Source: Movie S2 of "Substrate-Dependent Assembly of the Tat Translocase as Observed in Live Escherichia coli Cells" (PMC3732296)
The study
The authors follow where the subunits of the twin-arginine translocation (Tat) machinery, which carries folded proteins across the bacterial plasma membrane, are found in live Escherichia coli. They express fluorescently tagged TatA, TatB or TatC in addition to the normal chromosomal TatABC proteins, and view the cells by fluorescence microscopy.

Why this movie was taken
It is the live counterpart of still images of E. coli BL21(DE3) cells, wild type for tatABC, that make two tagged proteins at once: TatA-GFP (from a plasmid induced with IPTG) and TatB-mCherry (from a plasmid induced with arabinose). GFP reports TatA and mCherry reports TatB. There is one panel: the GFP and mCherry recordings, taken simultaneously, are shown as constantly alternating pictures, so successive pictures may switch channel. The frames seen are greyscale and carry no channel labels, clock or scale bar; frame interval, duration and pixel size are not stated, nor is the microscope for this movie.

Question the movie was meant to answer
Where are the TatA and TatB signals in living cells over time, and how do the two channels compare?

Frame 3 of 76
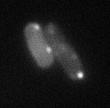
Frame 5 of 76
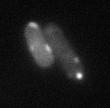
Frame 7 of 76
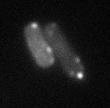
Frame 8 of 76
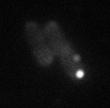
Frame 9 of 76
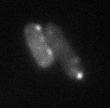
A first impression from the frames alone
Shared flank spot fluctuates step for step in both channels, suggesting the two subunits diffuse as one assembly. Seen: the distance from the flank spot to the polar cluster, judged by eye, rises and falls together when each odd picture is paired with the next even one. It is longer in 3/4, shorter in 5/6 and 7/8, shorter again in 17/18, then steadily longer through 21/22, 23/24 and 25/26. Pairing each even picture with the following odd one matches less well (4/5, 16/17). Inference: odd-even pairs are probably the simultaneous exposures, and both subunits ride on one mobile body. This goes beyond shared average position. It also suggests that some small mismatches in my notes came from comparing pictures taken at different moments. Whether the body is a translocase or a mixed deposit of overproduced fusions is open.

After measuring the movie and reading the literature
Two Tat proteins ride one moving spot
In one bacterium a side spot carrying two parts of a protein-export machine wanders away from the cell pole and back until it reaches it, both coloured tags following much the same path, as the authors already say in their movie legend.

Limits first. This is one two-colour spot, in one of two cells, in one movie. No single-label two-channel control exists, the other movie has TatA alone, and the test of exact simultaneity came out against the reader.

The right cell has a bright polar cluster and a weaker flank spot. I fitted both and found the flank spot in both channels in frames 3-50. The reader's distances are right: about 19 px in 3/4, 16 in 5/6, 7/8 and 17/18, then a rise to 22-23 by 25/26. The reader saw only the first third. After about frame 32 the spot travels back, is beside the pole at 45-49, and from 51 one polar spot is resolved.

The colours share this path: y correlates at 0.96 over 24 pairs. GFP bleed-through is unlikely, since the left cell's brighter GFP foci have an even-picture peak in just 7 of 35 focus-frames, against 13 of 13 for the detected flank spot. I infer, at about 80%, one mobile body with both tags. What moves it, and whether it is an active translocase, is untested.

The inference that odd-even partners are simultaneous is not supported. To frame 34 the reader's pairing gives better step correlation (0.71 against 0.28), but the mismatch comparison is not significant (p 0.08), and over frames 3-50 the pairings tie. Partner mismatch (0.8-0.9 px2) far exceeds the 0.06 px2 obtained when I injected a perfectly matched spot and refitted it. Even positions lead by 0.55 cycle (CI 0.32-0.82). Injection shows the polar blur does not create this lead. Sequential exposure is the simplest reading, but the lead is 0.15 outward and 0.64 on return, which a fixed delay would not predict. Changing composition or two nearby bodies is not fully excluded.

The source paper already reports the finding. Its legend describes this dot moving up, then down, fusing at the lower pole, with movements 'fully congruent for both stains'. Figure 7 is the still counterpart; Figures 3, 6 and S2 give single-label context. The authors read the dots as active translocases; a later paper says strains combining TatA with TatB or TatC fusions failed to support transport, unpublished and for its own constructs.

What is left as new is a measurement and a caution that congruence is good, not full. Frame interval and pixel size are unstated, so I give no diffusion coefficient.

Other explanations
1. GFP bleed-through into even pictures: about 3%; 28 of 35 left-cell focus-frames lack an even peak, 7 of 35 have one (chance, real TatB or slight leakage not separated).
2. mCherry bleed-through into odd pictures: about 5%; no single-label control. Against: frame 3 flank is weak while frame 4 is strong; later the odd spot stays clear as the even one fades into noise.
3. Common-mode motion: about 3%; little outline drift, and correlation persists relative to the pole (0.68-0.69, frames 3-26 and 3-34).
4. Two separate TatA and TatB bodies, or a body of changing composition, in the same zone: about 9%. For: excess mismatch and the uneven lead. Against: shared track and arrival.
5. For the lead only: pull from the polar mCherry blur. Injection did not reproduce it, so about 10%. Residual cause, such as uneven frame timing or changing spot shape, about 40%.
6. Mixed deposit instead of translocase: open, near even. Paper against deposit: clusters need tat partners and proton-motive force. PMC10092561: double-fusion strains did not support transport (unpublished, their constructs); the source strain also has native TatABC.

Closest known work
Nearest: PMC3732296 (opened, source): same spot, motion and conclusion, without numbers. New here: only the measured tracks and the finding that match is less than 'fully congruent', with an uneven even-channel lead. PMC5601993 (opened): TatA-YFP oligomers as bright mobile spots; one label in the passages read. PMC10092561 (opened): TatA-YFP imaging; TatA with TatB/TatC co-localization unfeasible because double-fusion strains lost transport. PMC3780885: could not be opened. PMC11178869: abstract only.

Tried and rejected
Pairing preference as proof of simultaneity: rejected; it vanishes in frames 3-50, 5-50 and in 5-26 relative to the pole. Polar-blur fit bias as cause of the lead: tested by injection, not supported. Interpolated best lag (0.3-0.5) can be favoured by smoothing, so regression and simulation were added. Fixed delay: weakened by the outward/return difference. Frames after 50 not used: spots unresolved. Per-frame display scaling and clipped polar pixels in frames 2-10 bar absolute intensity claims. Channel identity is inferred from pattern, not labels.

